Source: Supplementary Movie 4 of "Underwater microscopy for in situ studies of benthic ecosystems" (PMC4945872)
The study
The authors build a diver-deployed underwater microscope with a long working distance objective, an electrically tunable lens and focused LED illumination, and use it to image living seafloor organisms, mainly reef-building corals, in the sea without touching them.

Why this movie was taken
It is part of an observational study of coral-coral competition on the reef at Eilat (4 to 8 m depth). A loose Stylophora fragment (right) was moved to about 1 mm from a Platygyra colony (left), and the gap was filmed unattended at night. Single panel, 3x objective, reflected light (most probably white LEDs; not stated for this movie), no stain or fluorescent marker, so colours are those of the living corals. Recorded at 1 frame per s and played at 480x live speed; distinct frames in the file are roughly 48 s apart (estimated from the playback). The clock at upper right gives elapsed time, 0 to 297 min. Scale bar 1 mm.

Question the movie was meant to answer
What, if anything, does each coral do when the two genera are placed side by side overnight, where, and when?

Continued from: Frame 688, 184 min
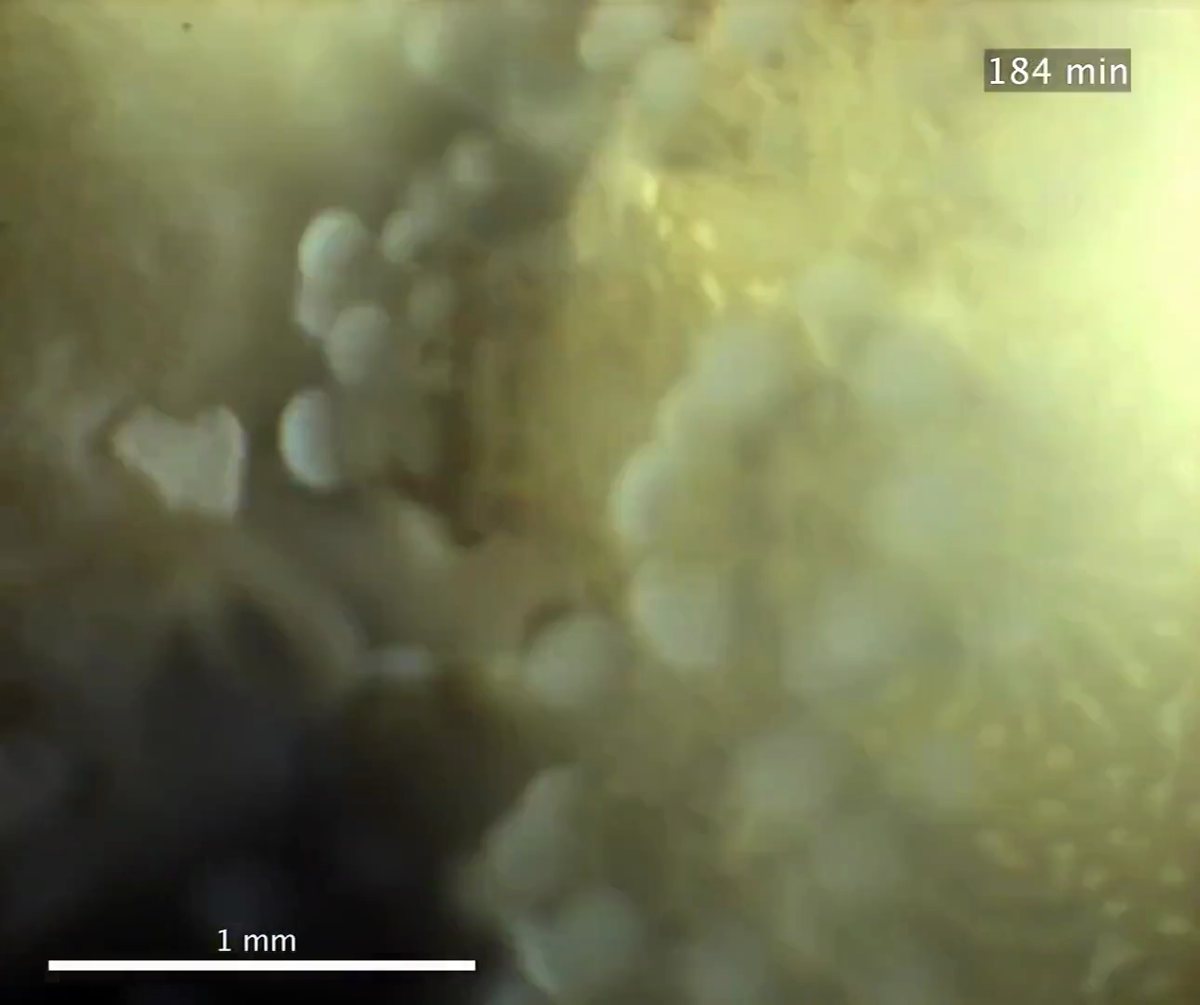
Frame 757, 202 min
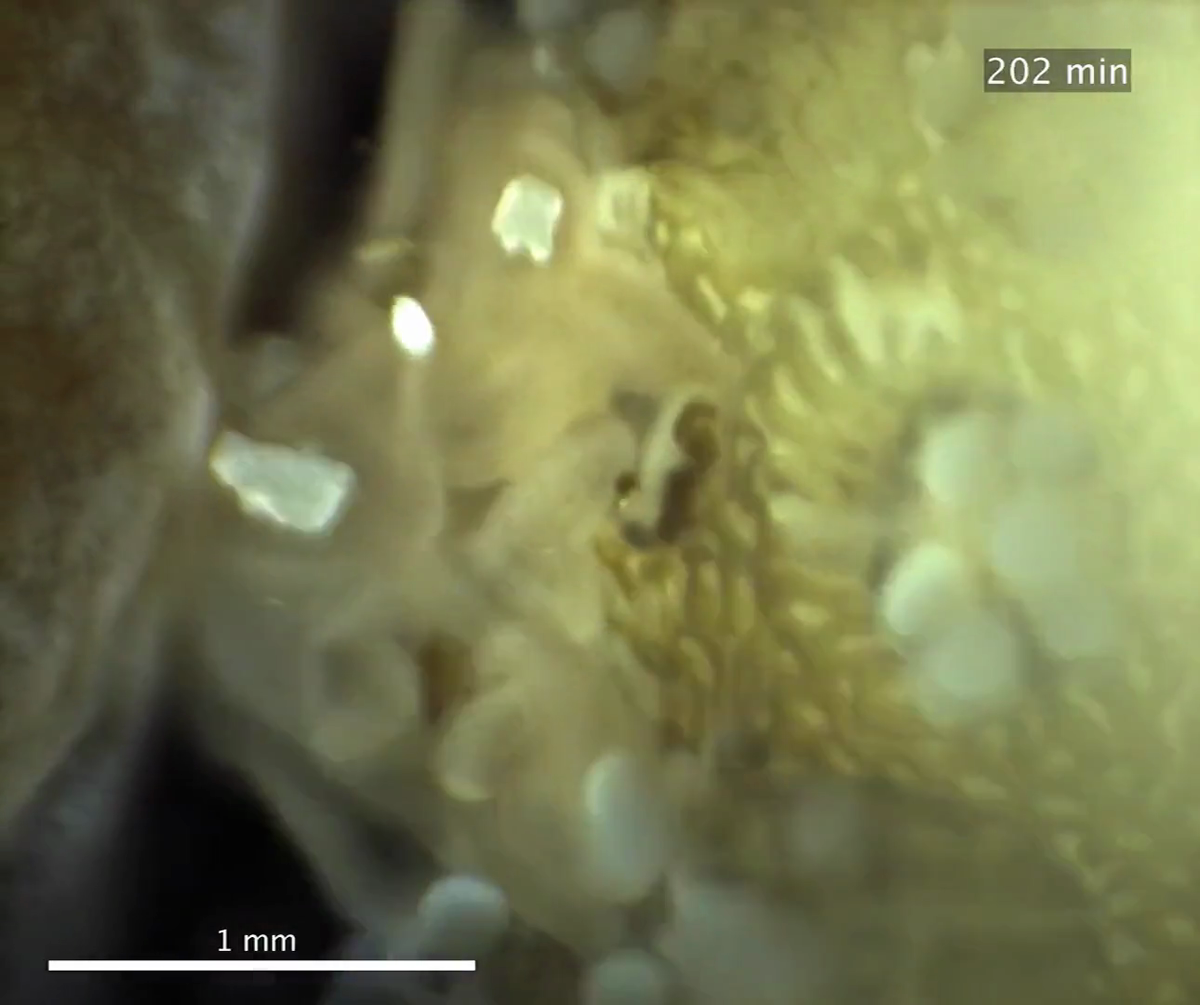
Platygyra is now very probably attacking with digestive filaments. By 185 min two or three pale cords fan from beside its particle across the lower gap to the base of Stylophora's border polyp; at 187 to 188 min they end in smooth, swelling lobes, and by 190 min a coil wraps around the polyp's lower tentacles. By 193 min stacked loops reach the coenosarc behind it, then spread along the border in both directions, forming a folded mass more than a millimetre long by 202 min. Such coiling fits mesenterial filaments, which carry stinging cells and digestive enzymes (PMC11269664) and which corals turn on rivals they touch (PMC7430897). The cords trace back to Platygyra, and in a companion movie Platygyra pushes similar round-ended cords onto a mesh bag of brine shrimp, so filaments from Stylophora are unlikely. The exit point is unseen.

Stylophora's border polyp, stretched toward Platygyra at 188 min, shortens by roughly half a millimetre by 193 min, its tentacles folding in; a dark curled body then marks the place, probably its contracted, perhaps injured, tissue. The inner polyp keeps its crown open at first, its tips within about 0.3 mm of the coils, then tightens into a bunched cluster by 200 to 202 min, probably by retractor contraction after stinging or chemical signals. Pigmented coenosarc beyond the coils persists; damage beneath them cannot be judged.

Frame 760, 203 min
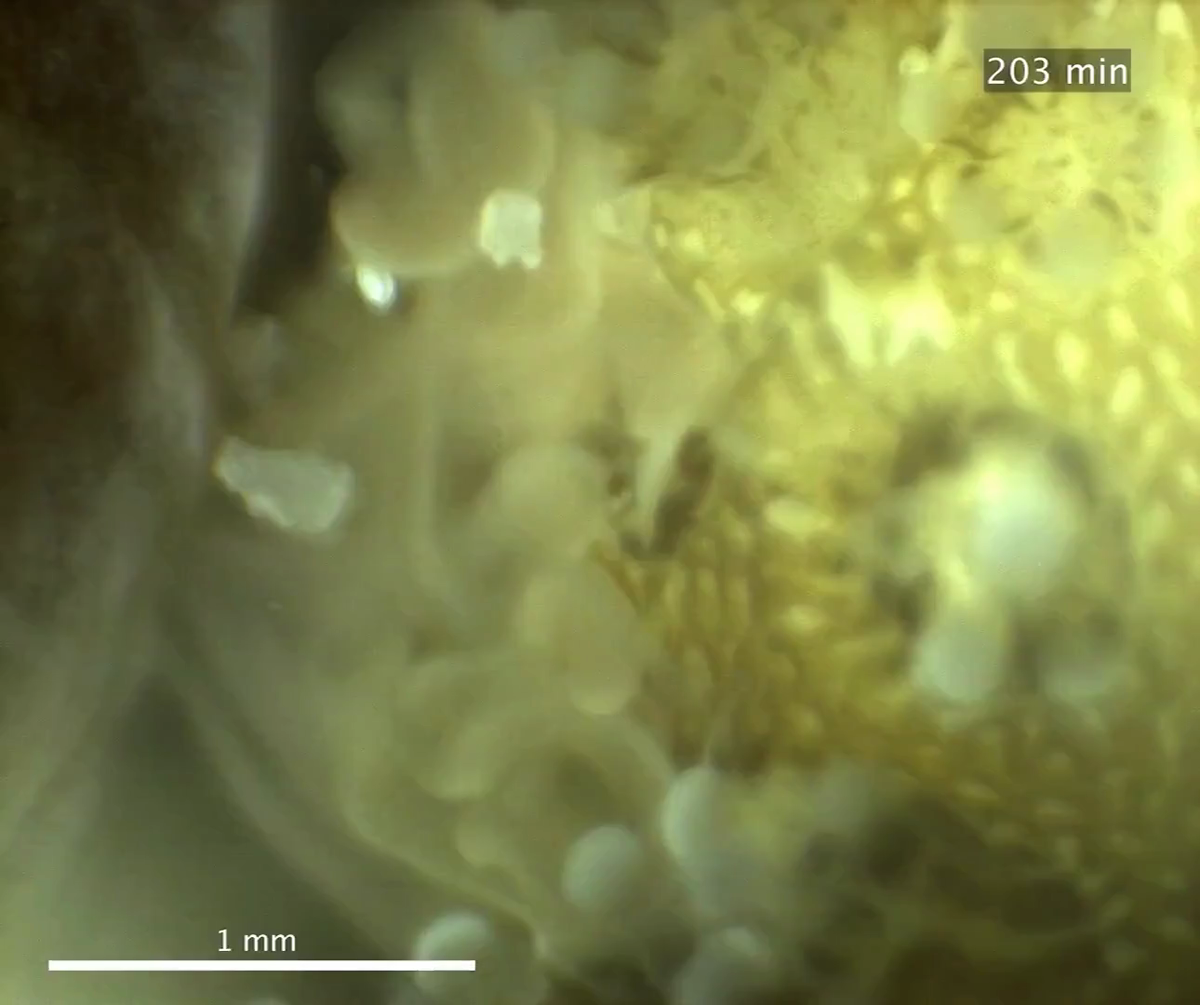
Platygyra's probable digestive filaments are actively writhing over Stylophora, rearranging within about a minute without yet covering much new ground. Thick, rounded loops swell into the upper gap, while lower coils reopen into arcs and cover the brown patch that had shown between them; the upper end of the dark body also becomes obscured. Cilia on the filaments and muscle in the attached mesentery probably drive this, keeping stinging and gland cells against fresh tissue. Two particles on the upper mass turn or shift, one by about 0.1 mm, while the particle at Platygyra's margin stays put, so the coils are moving rather than the colony. Translucent bands still run from that margin to the mass, supporting Platygyra as the source, though no exit point is visible.

Stylophora's inner polyp bunches further, with fewer tips visible and dark gaps around it, fitting continued retraction, yet tentacles at the lower edge still separate. Its pigmented coenosarc remains beyond the coils, now seen through less haze; the brightening there is probably optical, not bleaching.

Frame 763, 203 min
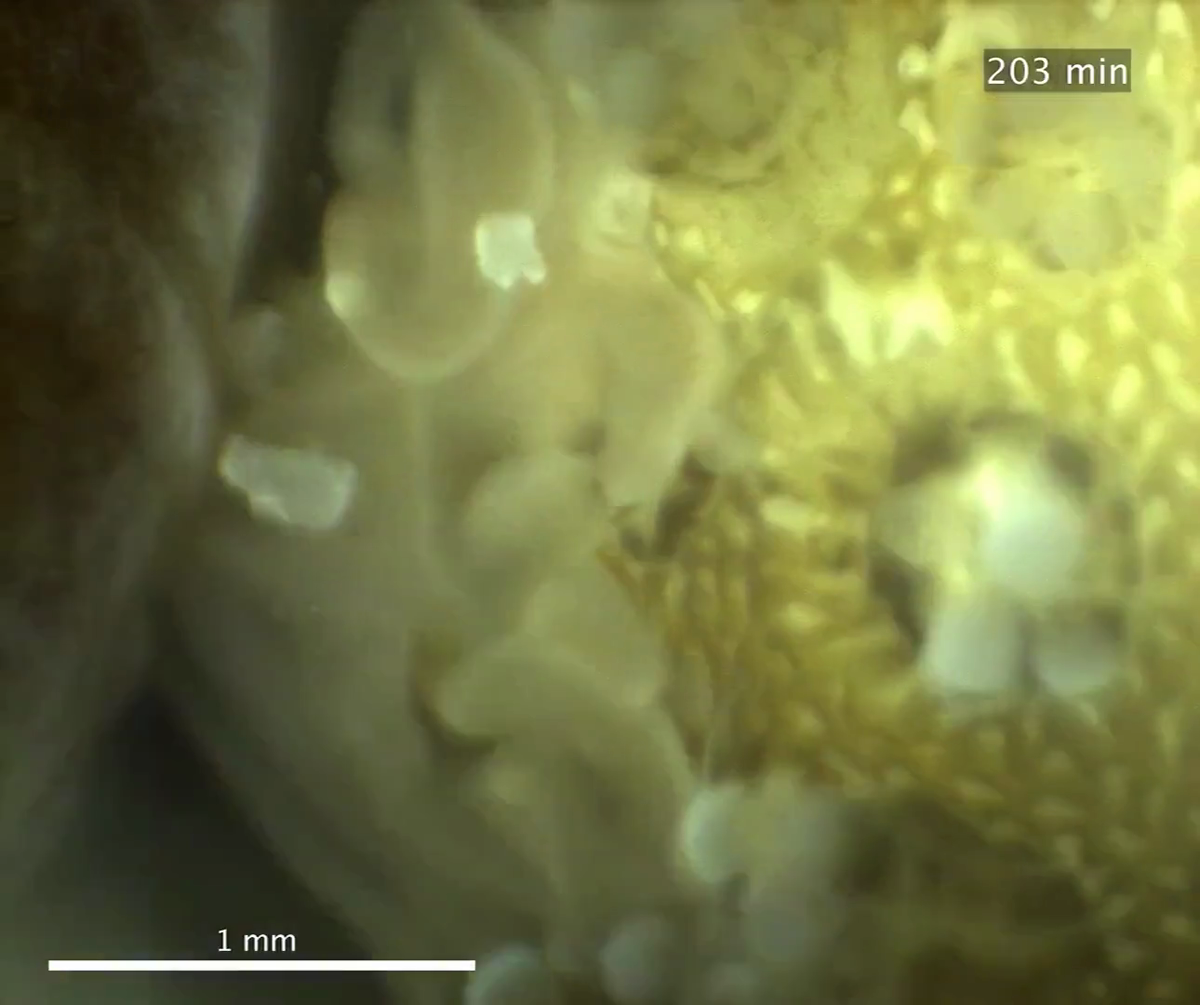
Platygyra's probable filaments keep re-looping over Stylophora's edge, shifting which patch of tissue they touch but gaining little new ground in under a minute. The upper mass tightens into a rounded loop, a neighbouring fold slides over more of the dark body, and the lower arcs fuse into one thick arch that uncovers a small brown patch on its gap side. Cilia and mesentery muscle probably drive these movements. Platygyra's marginal particle and the inner coenosarc stay put, so colony drift is unlikely.

A broad translucent sheet still joins Platygyra's margin to the coils, its outer edge nearly fixed. It may be the attached mesentery or body-wall tissue, and it further supports Platygyra as the source.

Stylophora's lowest tentacles move about 0.15 to 0.2 mm away from the arch, either contracting or being pushed. The inner polyp stays bunched, with three blunt tips in a dark hollow rather than withdrawing completely. Coenosarc beyond the coils remains pigmented; tissue beneath them is hidden.

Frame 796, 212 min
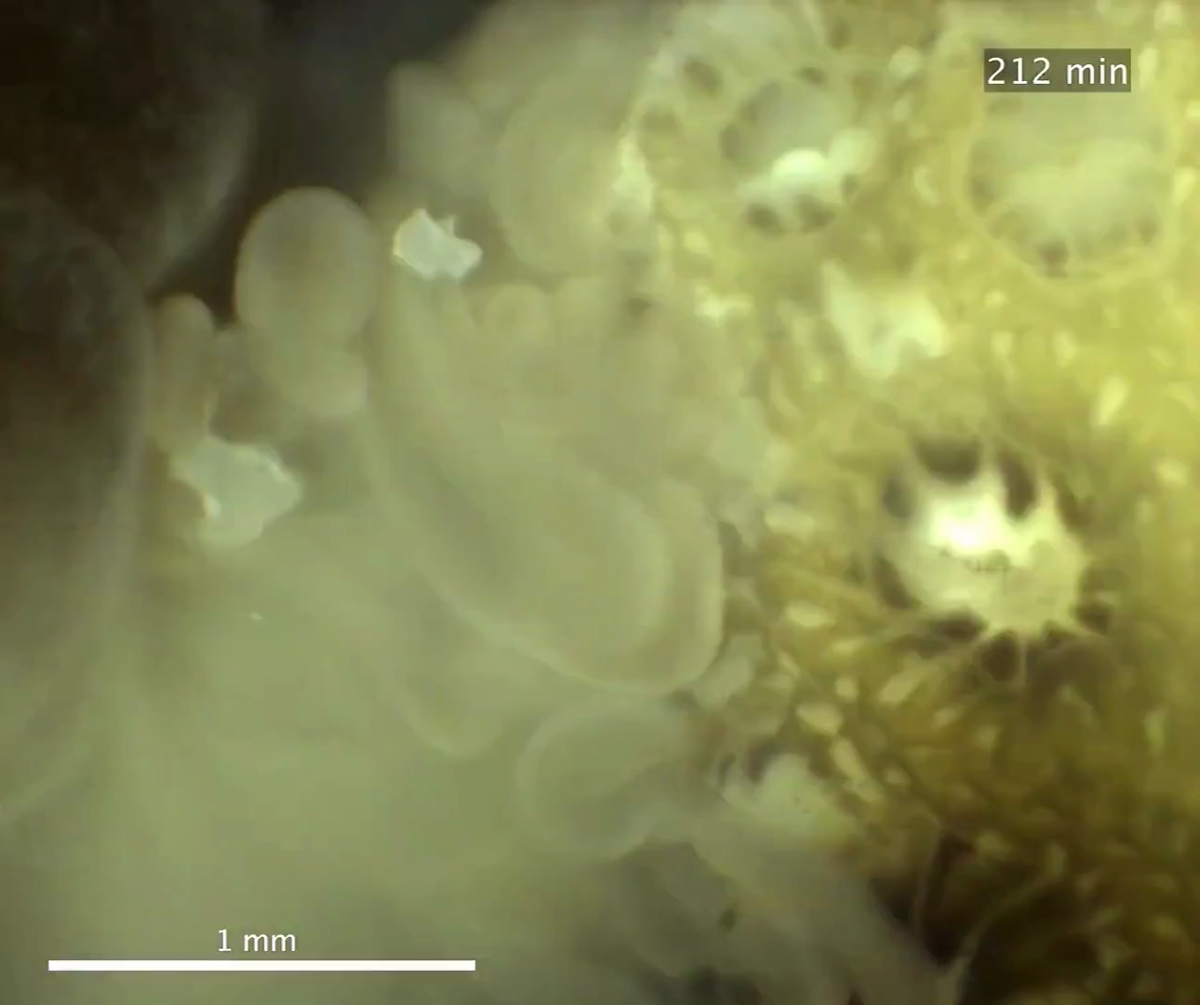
Stylophora now withdraws its polyps across the visible colony while the probable digestive filaments keep working its edge. The inner polyp still had blunt tentacle tips at 205 to 206 min; by 209 min they are gone, leaving a pale ring or star with dark hollows between radiating partitions. Tips at the lower edge also disappear between 206 and 209 min, and a similar hollowed polyp shows there. Retractor muscles have probably pulled tentacles and column into the skeletal cups. Because the inner polyp lies beyond the visible coils, a signal through the colony's nerve net is plausible, though diffusing chemicals could also reach it.

The filaments spread over more of the lower edge and reshape quickly: nested loops at 209 min open into long, round-ended tubes by 211 min, and one bulges back toward Platygyra by 212 min. Their inner front barely advances. Translucent bands continue to link Platygyra's margin to them, supporting it as the source. Coenosarc around the inner polyp remains pigmented; pale ridges near the upper edge could be thinned tissue or exposed skeleton, so digestion is unproven.

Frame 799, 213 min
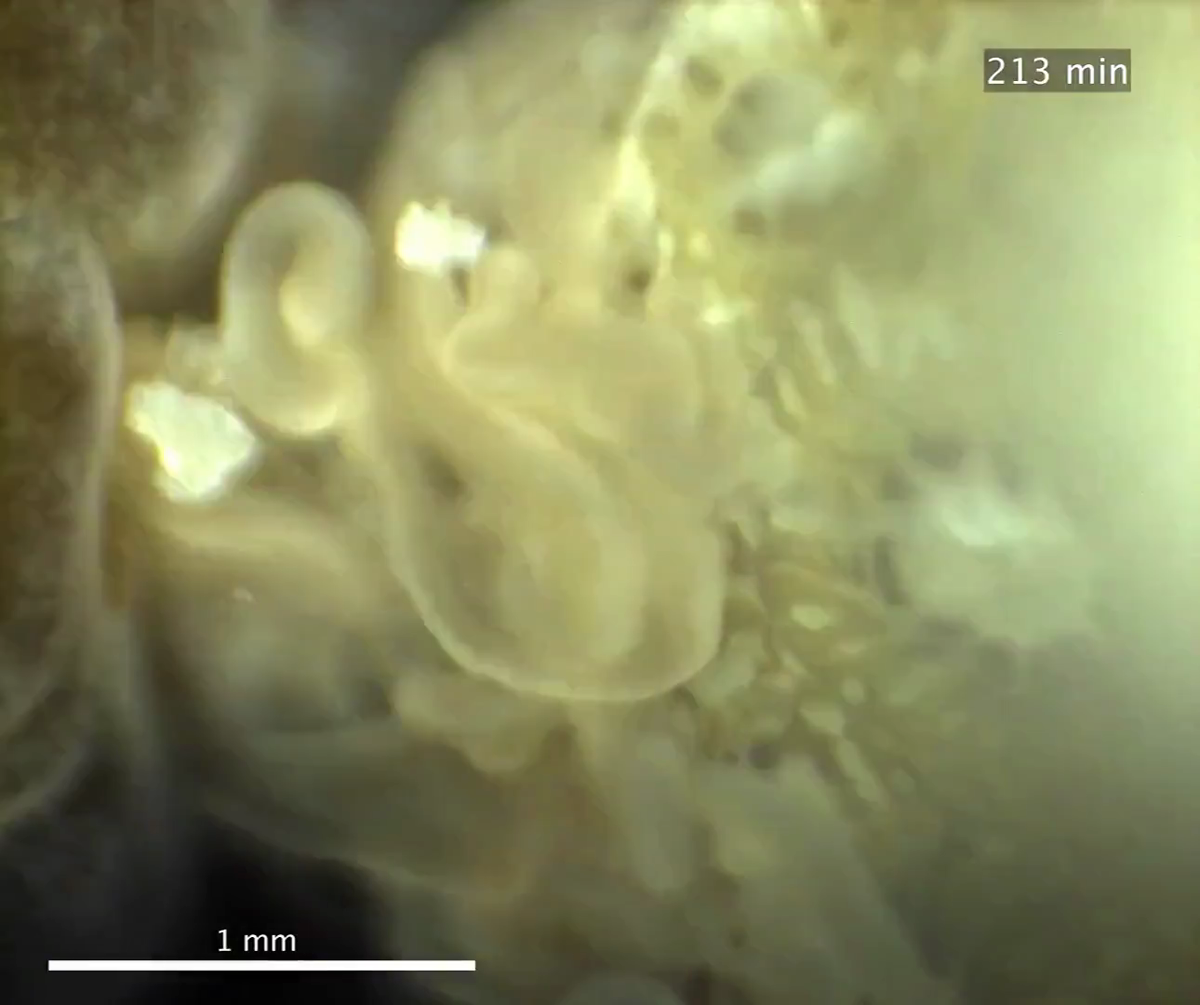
Platygyra's probable digestive filaments keep recoiling over Stylophora's edge without advancing, and their link to Platygyra is clearer. As glare leaves the lower gap, a thick pale band shows running from beside Platygyra's margin, just under its particle, toward the coils, with a broad translucent sheet below it. A filament cord on its thin mesentery would look like this, which strengthens Platygyra as the source, although the exit point is still unresolved. Both structures may have been there already, hidden by haze.

The rounded body in the upper gap now reads as a hooked tube, and the lower nested loop gives way to straighter, finger-like lengths, while the large central loop keeps its outer edge. Such local bending fits cilia and mesentery muscle. Platygyra's particle moves about 0.15 mm back and along the border with a slight margin retreat, yet the particle on the coils barely shifts, so Platygyra's tissue is probably contracting locally.

Stylophora's inner polyp still shows only a pale star, with no tentacles visible. Glare now veils its coenosarc, so the paling is not evidence of bleaching.

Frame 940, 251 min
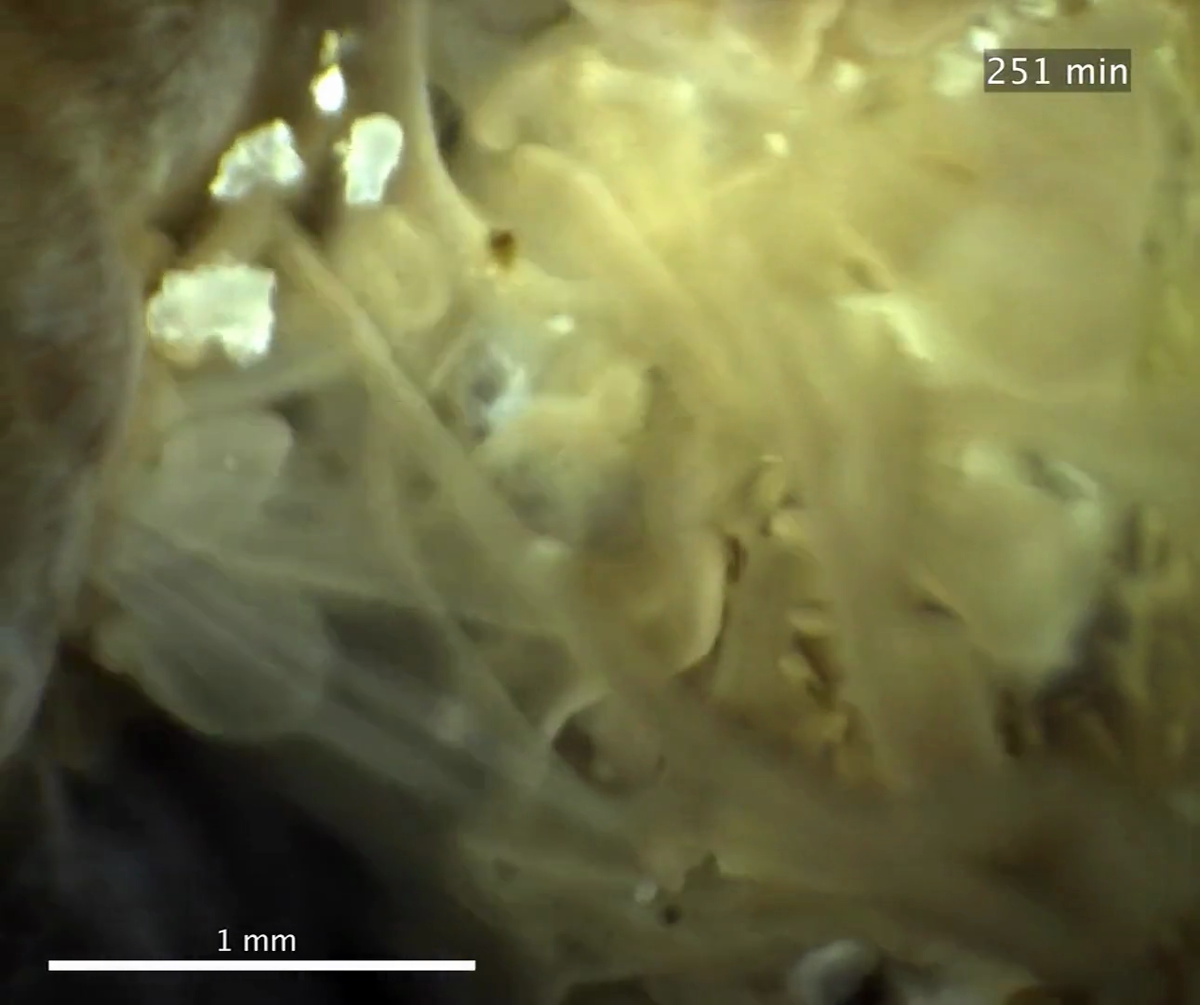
Platygyra's digestive filaments have overrun Stylophora, making it the clear aggressor. Their front stays near the inner polyp's outer side until about 225 min, with one loop coming within about 0.15 mm at 215 min. It laps over that polyp by 228 to 230 min and passes it higher up by 238 min, advancing almost 1 mm. By 251 min coils and long bands cover most of the visible colony. The lower gap fills with a fan of translucent strands and sheets converging on Platygyra's margin, strong evidence for its mesenteries as the source. More mesentery is probably being extruded while cilia and muscle spread it. The opening itself remains hidden.

Stylophora's retraction does not hold, and it cannot keep its tissue clear. Smooth white lobes reappear in the inner polyp's cup from about 218 min and by 231 to 233 min form a partial crown roughly 0.6 mm across beside the filaments; tips also stand out from an upper edge polyp at 222 to 226 min. These are probably tentacles re-emerging, perhaps swollen or injured, before bands cover them by 236 to 239 min. A pale, hollowed patch near the edge from 238 min could be stripped skeleton. Surviving pigmented coenosarc at 245 min is mostly covered by 251 min, leaving ridged remnants. Extracellular digestion is likely, but tissue loss is not yet proven.

